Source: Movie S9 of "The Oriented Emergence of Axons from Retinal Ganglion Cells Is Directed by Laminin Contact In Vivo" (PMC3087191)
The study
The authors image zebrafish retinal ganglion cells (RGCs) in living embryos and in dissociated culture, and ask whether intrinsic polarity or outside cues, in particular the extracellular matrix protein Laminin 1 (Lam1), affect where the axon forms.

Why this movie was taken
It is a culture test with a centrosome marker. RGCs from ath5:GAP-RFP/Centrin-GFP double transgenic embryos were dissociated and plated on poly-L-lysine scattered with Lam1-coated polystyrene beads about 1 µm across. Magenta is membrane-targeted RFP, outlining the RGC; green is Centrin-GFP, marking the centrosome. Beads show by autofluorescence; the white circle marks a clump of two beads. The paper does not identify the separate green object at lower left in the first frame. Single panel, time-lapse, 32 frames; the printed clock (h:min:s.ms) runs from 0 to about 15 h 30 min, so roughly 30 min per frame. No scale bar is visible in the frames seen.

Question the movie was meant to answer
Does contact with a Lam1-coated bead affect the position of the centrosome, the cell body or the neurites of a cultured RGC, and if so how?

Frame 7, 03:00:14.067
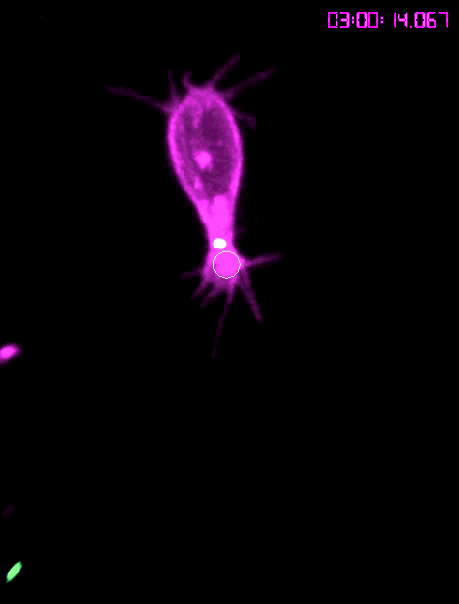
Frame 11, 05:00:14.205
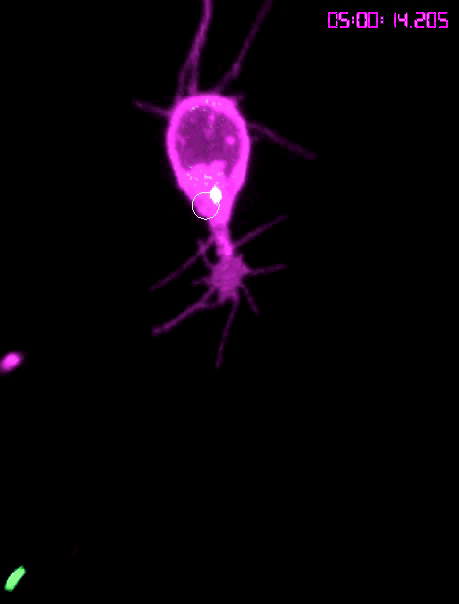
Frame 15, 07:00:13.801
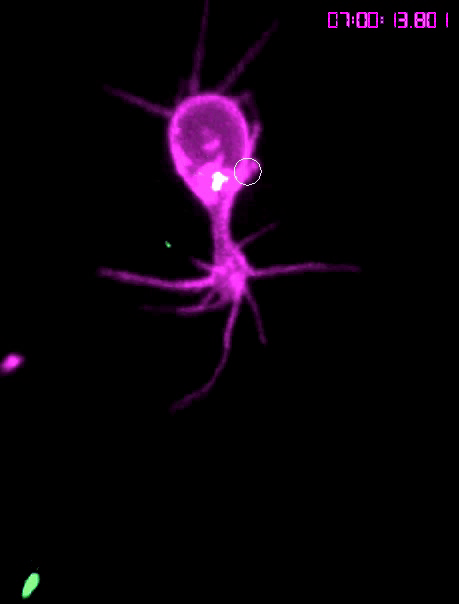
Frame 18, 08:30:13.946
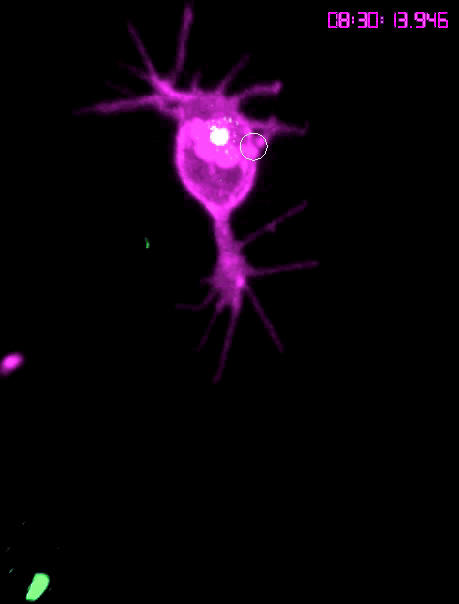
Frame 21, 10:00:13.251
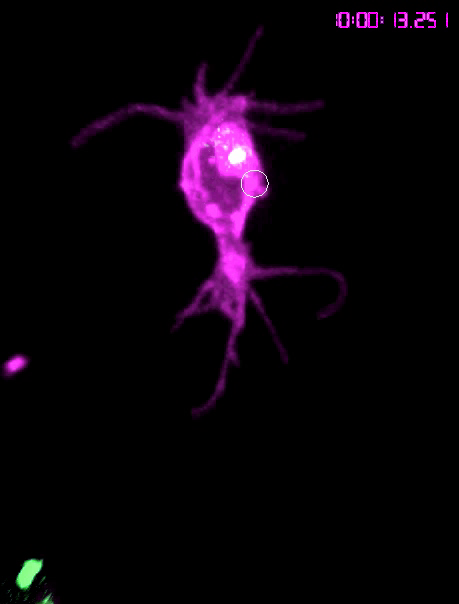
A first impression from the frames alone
The growth cone stays parked at the original bead site for about 9-10 h after the beads leave, and a swelling still marks that place on the final axon. Seen: the growth-cone body forms on the beads at 02:00. The beads slip away from 04:00, yet the centre of the growth cone stays almost where it formed until about 13:30, judged against the stationary bead-like object outside the cell. Rapid growth then starts, but a swelling with small side processes remains at about the same place at 14:30-15:30. Inference: the cell may remember a place rather than the beads themselves. Laminin may have rubbed off onto the sticky poly-L-lysine, the cell may have left its own matrix there, or a durable adhesion may outlast the cue. This could explain why the neurite no longer needs bead or centrosome contact, and it makes the bead's present position a poor measure of the cue. A simple alternative is that a growth cone paused at an arbitrary place.

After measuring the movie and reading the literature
Growth cone lingers where laminin beads had been
In one filmed nerve cell that pulled laminin-coated beads off the dish, the tip of its future axon stayed where the beads had been for about six to eight hours before growing on and left a thickening there; why it stayed was not tested, but a thickening at a former tip position also formed in one of two cells filmed with no beads described.

What cannot be tested comes first. Nothing here labels laminin or adhesions, no beads were removed on schedule, and no matched bead-free cell gives a normal pause length. The cause of the behaviour is therefore open; what follows is one tracked cell.

In that cell, a retinal neuron touches two laminin-coated beads, builds a growth cone on them, then pulls the beads onto its cell body. The growth cone does not follow. The landmark bead appears only at 02:30 and drifts with the field, so positions were corrected from there. The beads sit 81-88 pixels above it before leaving at 04:00. The widest part of the growth cone is at 80-86 pixels then and at 72-89 until 12:00, within about a micrometre (scale estimated from Fig 5D). The centroid is noisier, 63-98 pixels. The leading edge holds until about 09:30 apart from brief excursions, is restless from 10:00, and advances steadily from 12:30. The dwell after bead departure is thus 6-8 h, not 9-10 h. A swelling remains at 80-91 pixels on the final axon.

Does the cell remember a place? The coincidence is weak evidence, since a growth cone that forms at the bead and pauses will pause there. In Movie S6B, with no bead described, a former growth-cone site stays swollen for 15 h. But its neighbour S6A shows no obvious lasting swelling, so that is one of two, and neither paused for hours. S1A did hold a short process for hours by eye. The long stalls recur in both other laminin-bead cells, in stills only. That pattern leaves a laminin-linked anchorage open, and I lowered my preferred explanation, ordinary stalling with a remnant, to about 0.55.

Another rival deserves more than I first gave it: beads and centrosome are again near the neurite base around 11:00-13:00, just before and during extension. They were there at 04:30-07:00 too, without extension.

The paper reports the main consequence: commitment only transiently depends on localized laminin contact, and Fig 5D pictures the parked growth cone. In the passages read it does not discuss the pause length or the swelling. The nearest outside paper opened, PMC4870373, describes hours-long pausing of large growth cones on poly-L-lysine in Aplysia. What is left as new is a measured 6-8 h dwell at a vacated bead site and a remnant swelling, in one cell. The practical caution holds for this cell: the beads' later position is a poor guide to where the cue acted.

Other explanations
(a) Laminin footprint shed on poly-L-lysine. For: growth cone within about 1 um of the bead site for 8 h; in Fig 5A,B beads shift toward the soma while the growth cone stays distal. Against: not needed for a swelling (S6B); co-location is expected because the growth cone formed there. Untested. 0.15.
(b) Lam1-induced durable adhesion or own matrix. For: the hours-long stalls are in Lam1-bead cells and not in the 2 S6 cells. Against: S1A pauses for hours by eye without described beads. Untested. 0.17.
(c) Soma, bead or centrosome position gates outgrowth. For: beads and centrosome are again near the neurite base around 11:00-13:00, just before and during advance (movie frames 23-27; circle positions for frames 25-27). I understated this before. Against: both were also near the base at about 04:30-07:00 without advance. One cell. 0.08.
(d) Drift, annotation error or a bead left behind. Against: drift corrected from frame 6, doublet seen on the soma, no spot left. 0.02.

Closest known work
PMC3087191 (source, passages opened): same cell; commitment outlasting contact is reported and the growth cone is pictured in Fig 5D; what is left is the measured 6-8 h dwell and the remnant swelling in one cell.
PMC4870373 (passages opened; nearest outside paper): Aplysia growth cones on poly-L-lysine pause in a large spread state, typically >3 h, and may resume. Same kind of pause; different species, no laminin bead, no bead departure.
Szebenyi et al. 1998: title only, in the reference list of PMC5645936 (passages opened): branches develop from active axon regions demarcated by the paused growth cone. A lead, not read.
PMC1636330 (passages opened): zebrafish RGC polarization on laminin-covered dishes; no beads.

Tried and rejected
Uncorrected positions: field drifts about 15 px between frames 6 and 12. Automatic circle detection failed in frames 16, 22-24 and 30-32; not used there. Mask centroid: wanders more than the widest point and is pulled by neck and filopodia; values given above. Green debris as fiducial: moves and changes size in the frames. S14: neurites still touch bead clumps, no departure test. S15: tips hold place for hours and a knot persists, confounded by the laminin island and crossing neurites. S1A and S1B: by eye only. S6A: no obvious pause or lasting swelling, against my reading. Fig 5A: a process reaches beyond the growth cone at 01:30-02:00 and is gone at 04:00, so parking there is not strict. First script failed on an import.

